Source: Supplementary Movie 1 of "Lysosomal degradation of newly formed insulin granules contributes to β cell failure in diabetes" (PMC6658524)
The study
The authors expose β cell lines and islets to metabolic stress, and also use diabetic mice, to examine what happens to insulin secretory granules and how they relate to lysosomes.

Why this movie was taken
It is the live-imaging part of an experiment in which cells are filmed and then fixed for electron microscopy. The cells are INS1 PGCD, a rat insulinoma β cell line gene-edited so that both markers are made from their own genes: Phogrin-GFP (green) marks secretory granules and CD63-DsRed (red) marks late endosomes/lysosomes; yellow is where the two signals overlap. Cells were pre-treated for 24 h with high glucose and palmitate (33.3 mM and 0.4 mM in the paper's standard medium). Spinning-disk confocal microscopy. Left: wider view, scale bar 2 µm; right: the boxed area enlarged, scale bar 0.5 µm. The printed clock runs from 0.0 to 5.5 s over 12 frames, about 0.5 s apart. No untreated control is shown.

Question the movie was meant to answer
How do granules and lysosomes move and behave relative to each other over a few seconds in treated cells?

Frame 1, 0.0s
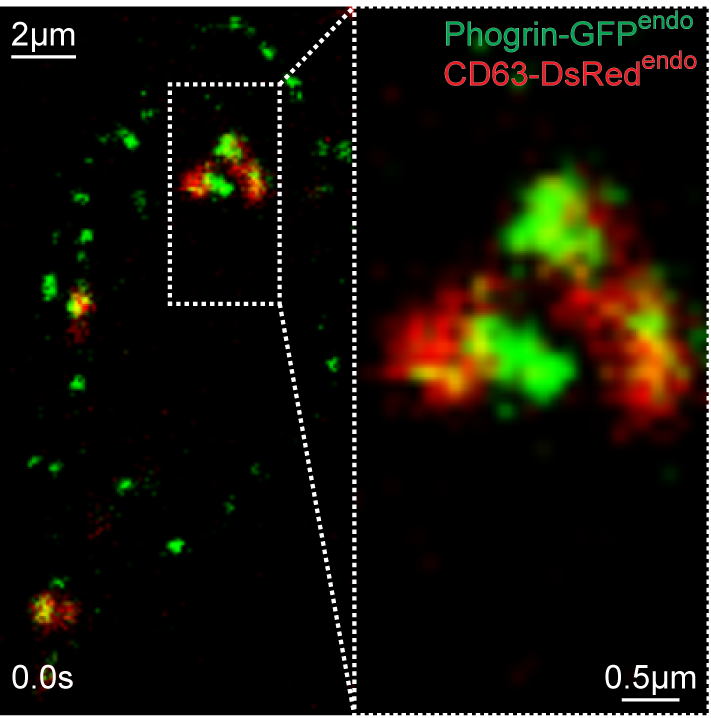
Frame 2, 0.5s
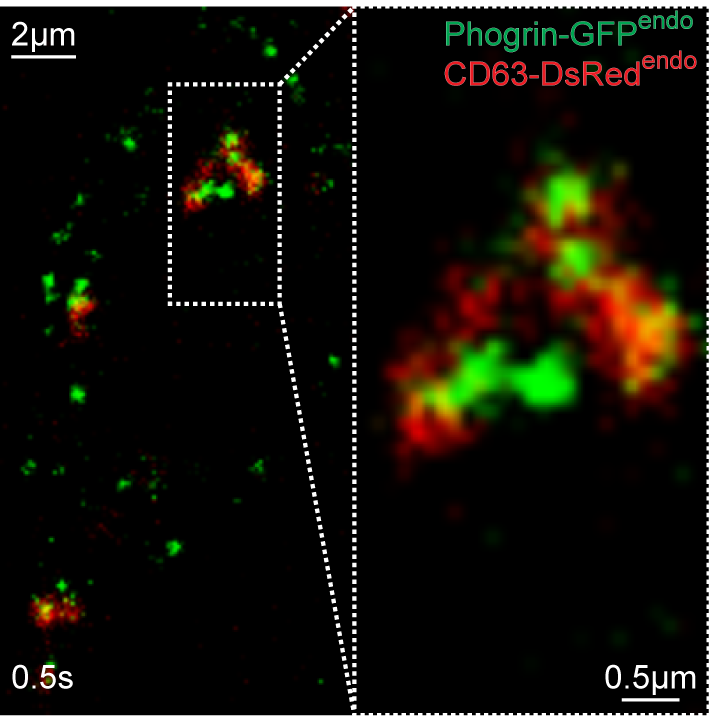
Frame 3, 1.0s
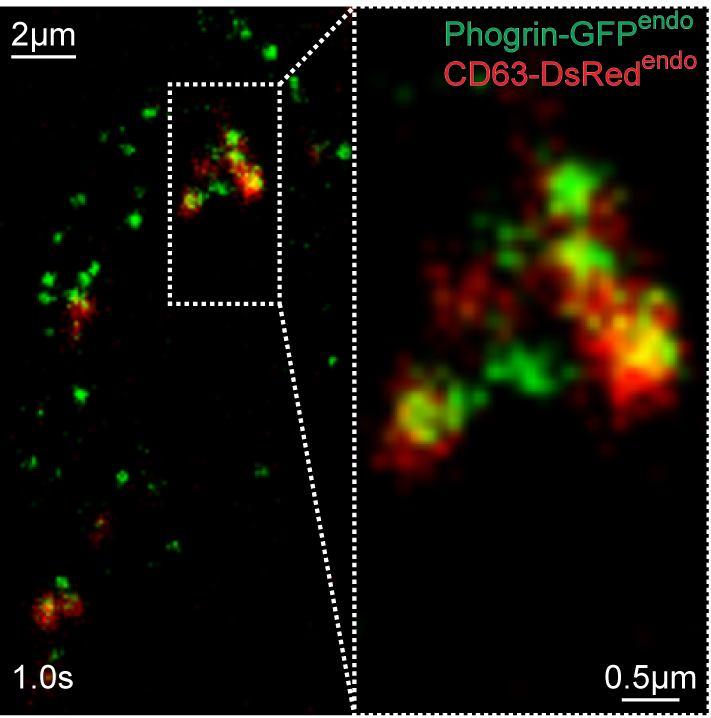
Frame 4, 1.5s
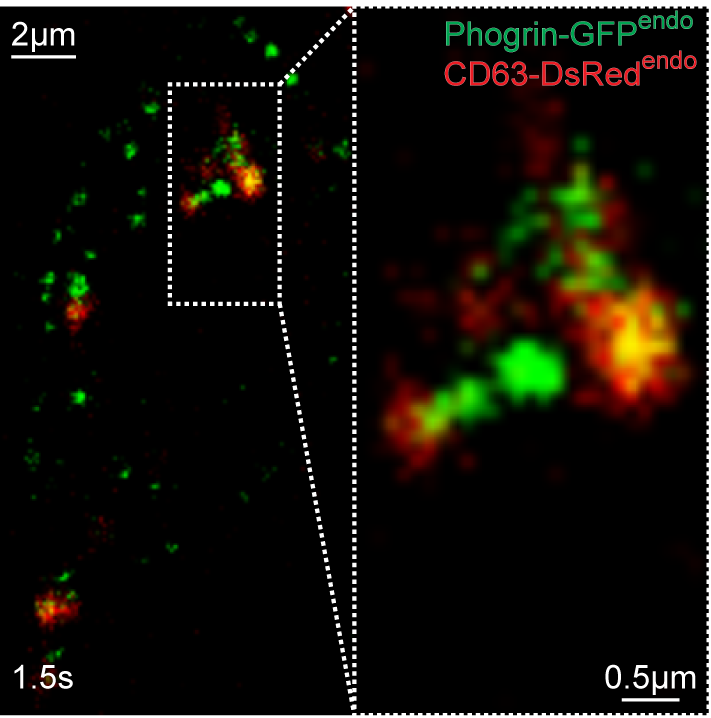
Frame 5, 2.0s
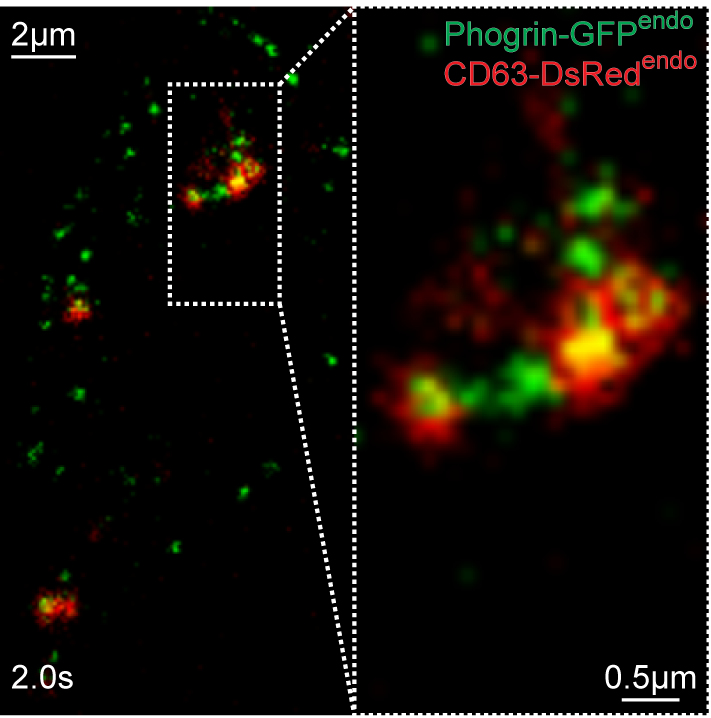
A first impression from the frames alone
The larger lysosome swings as an arm about its phogrin-capped tip, reversing its tilt and turning a triangular cluster into a crescent. Seen: at 0.0-1.0 s the arm leans away from the smaller lysosome and the cluster is a triangle with a dark centre. Through 2.0-3.5 s the arm bends into a crescent, and by 4.0-5.5 s it leans the other way, with the core about 1 µm nearer the chain while the phogrin-rich tip stays within a few tenths of a µm. The smaller lysosome moves little after 0.5 s, so convergence is nearly one-sided. Inference: the tip may be anchored, perhaps through docked granules on a filament, while a motor or a shortening bridge pulls the core end. The notes describe core advance, but not a hinge. This would mean that granules are joined by a lysosome pivoting onto them rather than by granules travelling to it. Rotation in depth, or two lysosomes sliding independently, could imitate it.

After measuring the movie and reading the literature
Bright lysosome signal shifts onto a nearly still granule
In the one cluster filmed, in one stressed insulin-making cell, bright lysosome signal shifted about one micrometre and came to overlap an insulin granule that had hardly moved, but the film cannot show whether one body swung on a hinge, slid, bent, turned in depth or was swapped for a neighbour.

What cannot be shown comes first. There is one event in one cell, with no depth data, no control and no second live movie, and the supplementary figure of this experiment was not available. The decisive change happens between two frames, and matching the green spots across that step gives a tie between two identities for the core. A continuous swinging arm is therefore unproven.

The change of shape is real. The long axis of the larger red mass leans one way in frames 1-4 and the other way in frames 5-12, a sign that survives reweighting of the pixels in all 12 frames. The brightest red signal shifts about 1.1 µm, while the smaller red lysosome hardly moves after the first half second. Drift and repeated frames do not explain it. Green fades strongly, which may explain part of the loss of spots.

The hinge fares less well. The phogrin tip is not a fixed landmark: its spot drifts and fades, and the later tip lies where a lower spot had been. Rotation is concentrated in 1 of 11 steps. Rigid rotation about a point near that lower spot fits far better than shifting the whole arm, but letting only the lower part slide, or mirroring the arm as turning in depth or bending might do, fits equally well.

The strongest result concerns which partner moves. A green granule between the two lysosomes shifts by only about 0.1 µm over frames 1-7, while the red peak shifts 0.75 µm, and red at the granule's position then rises from near zero to strong. All three cheapest matchings keep this granule in place. It is separable from other green only to frame 6, so later stillness is that of a merged spot. The granule's distance to the smaller lysosome does not shorten, which speaks against a contracting chain. In this one event, and in projection, lysosome signal comes to the granule. Contact, fusion, motor and anchor are untested.

The source paper uses the movie to state direct fusion; the passages read do not say who moves. Its Fig. 3 shows a lobed granule-containing lysosome, which makes a changing axis unsurprising. Granules docking on lysosomes have been filmed, motor-held endosomes turn abruptly, and INS-1 granules can be stationary. This is most likely a new example of familiar behaviour; the pivot stays possible at about 15%.

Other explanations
1. True hinge of one elongated lysosome (about 15%). For: rotation of 44-61° (frames 3-4 to 8-12, except one 67° fit, frame 4 to 11) fits far better than translation of the whole arm (r 0.91-0.94 against 0.75-0.85), with the fitted fixed point at x 1.94-2.25, y 1.10-1.45, near the lower green spot. Against: not at the phogrin tip; a single step; core-to-lower-spot distance varies 0.72-1.17 µm after frame 1; other models fit as well.
2. Turning in depth or bending (about 15%). For: mirror image of the early arm fits the late arm with 0-10° of rotation at r 0.93-0.96, slightly better than in-plane rotation. Against: no z data; blobs this size fit many models.
3. Swap: the early core moves up to (2.4,1.66) and another red/green body appears near the granule (about 15%). For: spot matching gives it a tie; frame 5 has two lobes. Against: arm red intensity 23-29 throughout and red peak brightness 230 to 233 across the step.
4. Drift, bleaching, scaling or colour delay as the whole cause (about 5%). Against: background does not move with the core; red geometry changes while red stays steady. Green fading is real, and sequential colours could misplace overlap while the core is fast (inference).
5. Shortening bridge: disfavoured; a dark gap separates granule and core until 1.5 s, and the granule-to-small-lysosome distance does not shorten. This is an add-on mechanism, not counted separately.
6. Ordinary tumbling of lobed bodies, compatible with all of 1-3: 1 of 2 other red bodies measured (lower-left) changes axis in frames where it is elongated; the mid-left one is too round to judge.

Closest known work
Nearest opened: PMC6658524, same movie, direct granule-lysosome fusion. Left as new: only that, in 1 of 1 event, the lysosome signal shifts and the granule does not.
PMC12425082 (opened): live granule docking on lysosomes and content entry in neuroendocrine cells; same kind of encounter, other cells, no statement on which partner moves in the passages read.
PMC11304332 (opened): abrupt, discontinuous 3D rotation of endosomes in runs and pauses, attributed to motor exchange; crossings of microtubules discussed as tethering sites. Same idea as the hinge reading; differs in probe and cargo, no granules.
PMC4195697 (opened): stationary, diffusive and directed granules in INS-1 cells; makes a still granule ordinary; no lysosomes.
PMC8186482 (opened): tethered and hourglass late endocytic organelles by EM; makes linked bodies plausible.
PMC13398080 (opened): crinophagy review; nothing on approach mechanics in the passages read.
PMC3908945 (not opened, search hit): diffusive and microtubule-driven lysosome motion.

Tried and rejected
Pure translation of the whole arm (r 0.69-0.88). Fixed phogrin tip as pivot: top spot drifts and fades. Smooth sweep: 1 of 11 steps carries the rotation. Mirror control: fits as well or better, so rotation alone is not diagnostic. Spot matching across frames 4→5: a tie, does not decide. Granule followed to the end: only to frame 6 as a separate spot. Drift and duplicated frames. Shortening bridge. Other red bodies as comparison: one changes axis, one too round.

